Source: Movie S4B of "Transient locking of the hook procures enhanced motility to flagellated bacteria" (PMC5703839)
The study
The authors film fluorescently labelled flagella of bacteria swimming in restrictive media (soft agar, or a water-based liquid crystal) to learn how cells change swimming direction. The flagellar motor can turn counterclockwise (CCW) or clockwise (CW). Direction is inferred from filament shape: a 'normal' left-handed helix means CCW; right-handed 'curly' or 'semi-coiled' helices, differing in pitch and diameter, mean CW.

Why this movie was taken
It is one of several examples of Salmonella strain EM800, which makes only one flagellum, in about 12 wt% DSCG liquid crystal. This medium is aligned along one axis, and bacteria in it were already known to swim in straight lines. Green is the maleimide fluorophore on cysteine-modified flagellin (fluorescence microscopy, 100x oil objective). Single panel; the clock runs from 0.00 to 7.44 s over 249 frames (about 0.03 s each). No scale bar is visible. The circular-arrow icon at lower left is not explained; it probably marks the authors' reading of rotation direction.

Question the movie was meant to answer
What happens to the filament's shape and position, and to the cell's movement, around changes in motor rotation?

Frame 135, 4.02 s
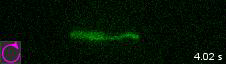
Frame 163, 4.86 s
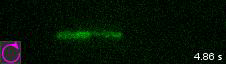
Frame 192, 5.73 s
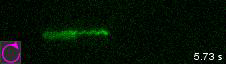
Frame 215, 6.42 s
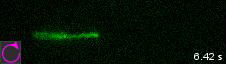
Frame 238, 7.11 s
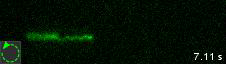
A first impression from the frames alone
The cell keeps pushing body-first through CCW to CW and back, with no reversal or turn. Frames: the filament trails the body before, during and after both icon changes. The leading end never backs up. Broad waves give way to a fine ripple and later return, and both run from body to tip. Established: a left-handed helix turned CW would pull the body backward, while a right-handed one turned CW pushes. Inference: the flagellin lattice flips handedness with the motor, so the two sign changes cancel and thrust persists. A motor reversal here acts as a change of gear, not of direction. This raises the question of when a switch does cause reversal in this medium, perhaps only when the filament takes another form or moves to the other pole.

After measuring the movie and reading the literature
Motor switches, but the bacterium keeps swimming forward
In this cell both marked motor switches (2 of 2) change the tail to another corkscrew form and back while the cell keeps going the same way; the source paper already names this a 'continuous run' and counts it after 65 of 146 switches to clockwise.

What is missing comes first: handedness cannot be seen in these projected movies and no locked-form mutant was filmed here, so the mechanism is inferred from filament shape, by me as by the authors.

A bacterium with one helical tail should back up when its motor reverses, unless the tail's handedness reverses too. The first reader saw this Salmonella cell swim on, body first, through both marked motor changes and inferred the second case. The observation holds, for 2 of 2 switches in this cell. The leading end runs left at 10.2 px/s in CCW, 14.5 in CW and 8.5 after the return. There is no sustained stop or backing at a switch, though a 30 ms halt would be missed and brief dips occur elsewhere. The filament wave is about 16 px at 5.3 Hz in CCW and 8.5 px at 10.3 Hz in CW, running to the tip in both (power ratios 11.1 and 4.4, shuffled limit about 1.7). The pitch ratio fits normal and curly filaments. In S4A the same test could not tell the CW wave's direction.

Across six liquid-crystal movies, 7 of 12 marked departures from CCW kept direction, one of them too brief to measure; four reversed and one was incomplete. The authors picked these movies to show each case, so this is a check, not a rate.

The paper has all of it. Case C, the continuous run, follows 65 of 146 CCW-CW switches; this movie is cited, Fig. 5 draws it, Fig. 6 shows its sister movie, and the text says opposite helicity keeps the push going. The reader's closing question, when a switch does reverse a cell, is the headline: a proposed brief hook lock. Permanently curly E. coli do reverse with the motor (PMC7522084), as the inference predicts.

One thing I did not find in print is a lead only. In 4 of 4 cells with long CW phases, these were mostly faster than the same cell's CCW phases, but short phases disagree: one of seven entries to CW slowed, three of ten returns to CCW did not slow, and S2B's last CCW phase is nearly as fast as CW. In S4B the slowing also starts before the second icon. Curly filaments travel less per turn in water, so the authors' other videos could be counted for this.

The submitted finding is real, reasonably read, and already published in its source.

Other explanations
(1) Shape change without a motor switch: 0.04. A right-handed filament still turned CCW should send waves to the body and pull the cell back; not seen here, provided the CW wave is not aliased.
(2) CW wave aliased (true about 23 Hz toward the body): 0.01; forward motion argues against it.
(3) Flow or stage drift: 0.01; the speed change-point falls at the first shape change (frame 134), and S4C and S2B cells reverse in the same medium.
(4) Focus loss or bleaching: under 0.01; intensity falls slowly (55.7k to 42.1k) but length steps and recovers.

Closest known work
PMC5703839 (source, opened): the same result, counted, drawn and explained, this very movie being an example. Nothing in the submitted claim is left as new.
PMC7522084 (opened): E. coli with permanently curly filaments swims forward with CW and backward with CCW; same mechanics without the compensating flip. Differs: water, and curly gives less travel per turn (0.083-0.097 v 0.156 um). It mentions a Salmonella curly mutant that also reverses.
PMC7326100 (opened): reports earlier work in which swarming E. coli back up with a normal-to-curly change; differs by reversing.
Left over, not in these three: swimming speed compared between CCW and CW phases in liquid crystal.

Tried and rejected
S4A CW wave direction: none found (0.97, null 1.40), near Nyquist. S3A edge tracking: right edge fixed at the clock even after recropping; only the icon sequence and left edge are usable. S4C and S2B phases of 5-16 frames: too short for firm speeds. Pause at the switch: not resolvable at 0.03 s. My first claim of faster CW in '3 of 3 testable cells' was too tidy: it omitted S2B and the short contrary phases, now included. S2A's CW phase overlaps filament winding and was not compared. Drift, duplicates and bleaching checked and rejected.

